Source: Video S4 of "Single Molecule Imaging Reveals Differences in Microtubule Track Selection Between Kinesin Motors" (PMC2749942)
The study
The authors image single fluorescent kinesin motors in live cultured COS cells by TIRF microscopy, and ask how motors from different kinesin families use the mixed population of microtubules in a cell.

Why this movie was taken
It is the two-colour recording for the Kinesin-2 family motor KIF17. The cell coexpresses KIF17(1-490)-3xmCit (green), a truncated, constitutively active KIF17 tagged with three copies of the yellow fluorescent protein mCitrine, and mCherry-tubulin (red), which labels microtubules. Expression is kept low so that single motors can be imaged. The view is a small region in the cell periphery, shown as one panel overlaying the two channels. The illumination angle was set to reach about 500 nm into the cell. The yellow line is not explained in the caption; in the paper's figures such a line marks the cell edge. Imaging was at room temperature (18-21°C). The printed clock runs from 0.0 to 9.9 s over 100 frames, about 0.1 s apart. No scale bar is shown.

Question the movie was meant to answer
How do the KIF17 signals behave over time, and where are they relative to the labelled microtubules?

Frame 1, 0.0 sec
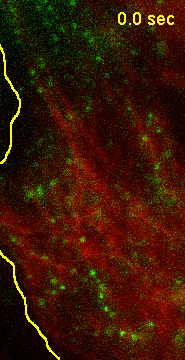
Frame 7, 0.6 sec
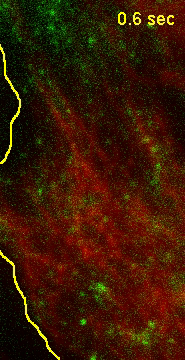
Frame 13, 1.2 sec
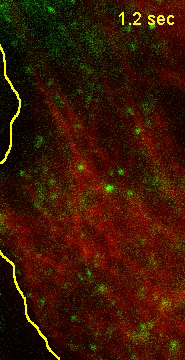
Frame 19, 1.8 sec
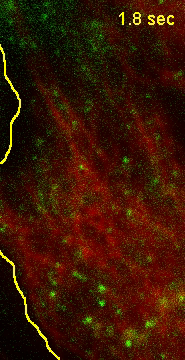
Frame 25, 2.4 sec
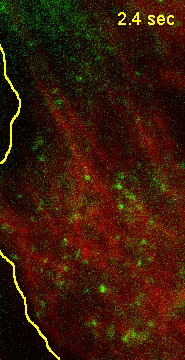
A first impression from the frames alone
Both permanently lit sites may lie on one hooked track that mCherry-tubulin barely shows. Seen: at 0.0 s KIF17 spots form an almost continuous J-shaped line. It runs down the border of the tubulin-poor area and then curves inward into the arc at the deep site. Parts of this line refill at 2.8-3.0, 4.3-4.5, 5.6 and 9.7-9.9 s. The two sites lit in every frame both fall on it. Inference: a single curved microtubule, or a small set, could be repeatedly loaded by motors while staying nearly invisible in the tubulin layer. The two anchors could be places where it is bent, crossed, attached or modified. The notes treated the border row and the deep arc as separate. If they are one track, motors report a microtubule that the tubulin label misses, which matters for any claim about track choice. Sparse spots can look aligned by chance.

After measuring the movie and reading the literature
Hook-shaped motor row not shown one track
A hook-shaped row of fluorescent KIF17 motors is clear in 3 of 100 frames of one cell, but the places where the hook would have to bend carry no more motor traffic than random places, so one hidden curved microtubule is not supported and a chance line-up of separate track pieces with unmoving blobs is more likely.

The test that would settle this, a total-tubulin stain or super-resolution image of this site, cannot be run here. The straight joins that I first preferred also failed. What follows is narrower for both reasons.

Motors walking on a microtubule can draw it, so a hooked row of KIF17 spots might reveal a filament that the tubulin label misses. In one cell, about ten spots trace a hook in frame 1, and its path is fullest in frames 1-3 of 100. At 7 of 7 claimed refill frames coverage is unremarkable. The lit sites are real: two in 100 of 100 frames, the diffuse arc in 94.

With static light removed, the border resolves into two rows about 10 px apart, with more pieces below. The hook needs bends, and 3 of 3 carry no more traffic than random placements, with or without the first ten frames (p=0.21-0.55). But straight joins are no better (p=0.44, 0.55), and only the right border row is stable in both movie halves. The gaps are too rarely visited to show how pieces connect. Of 45 linked moving spots, none crosses from border to arc, though a few short runs lie on the lower hook. Of the ten frame-1 spots, 5 lie within 2.5 px and 8 within 4 px of a row or static site, above chance. Chains as long arise in 8% of time-shuffled sets: borderline.

Tubulin visibility is mixed. The red layer is one static picture and fits the motor map best 4-5 px to the side (r=0.29; seven controls 0.05-0.15). A red filament then lies under the right row, but the left row stays poor in red, as the first reader said, and some segments fit worse.

The paper does not describe this hook. Fig. S5A appears to show the same field: its 'Kif17 SD Map' looks like this video's red 'mCherry-tubulin' layer, so the labels conflict; which is right is unknown. Its acetylated-tubulin panel shows an oblique line and no hook, matched by eye. Curved tracks (Figs 4B, S2B) and mapping microtubules by motors (PMC5746200) are known.

Conclusion: the row is seen; a single hidden hooked microtubule is not supported (about 10%). Separate track pieces aligned by chance with unmoving sites is the likelier reading (about 65%). How pieces join, and what the unmoving sites are, is untested.

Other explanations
1. One hooked, poorly labelled microtubule from border to arc: about 10%. For: the J in frames 1-3, P 0.05-0.08 against chance chains, short runs on the lower J, row L lying in weak red. Against: 3 of 3 bends at background, no coordinated refill, 0 of 45 runs crossing, no hook seen in the S5A acetylated-tubulin panel. Not excluded: a hook used once in 10 s or a non-acetylated one.
2. An ordinary labelled microtubule bending gently from the border into the left end of the arc: about 15%. For: red shows a short curved strand near (116,318)-(131,338); unshifted red is high on the arc (18.9) and moderate in the gap (7.3); KIF17 is reported to linger at plus ends. Against: motor signal in the gap p=0.21-0.40 in every subset; the strand does not clearly reach row R.
3. Two straight tracks R+B and L+A: a version of the best explanation, not separately shown; for it, similar headings and a peak at 60 degrees from both row ends (28.6, 27.6); against it, peaks at 78-90 degrees of equal or greater height (31.5, 28.1) and both joins at background.
4. Stage drift or repeated frames: no repeats; red shows no drift but is static, so it cannot report green drift; spots lit throughout keep their place.

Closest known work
PMC2749942 (source, opened): motors outline tracks in SD maps, including curved ones; acetylated-tubulin stain of apparently this field. Does not discuss this hook. PMC5746200 (opened, passages): motor-PAINT maps microtubules from thousands of purified-motor runs on extracted, fixed cells; same principle, far more localizations. PMC9998657 (search abstract only): rigor kinesin-1 marks stable microtubules. Left as new: nothing established about a hidden hook; only the label conflict and channel offset in this paper's own files.

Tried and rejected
My first claim that the rows run on straight was dropped as shown: both straight joins are at background. Kymographs on four paths gave static streaks and flashes, no run crossing the bend. Linked trajectories (45) are too noisy for direction statistics. Ray sweep from row ends was ambiguous. Strip counts were dominated by static sites. Per-frame red-green correlation 0.59 reflects colour bleed or codec, so red was averaged over low-green pixels. Videos S5 and S2 align best at about 1 px, so the 4-5 px offset is larger here. Cannot be run: total-tubulin stain or super-resolution of this site; numeric registration to Fig. S5A (figure files not loadable).

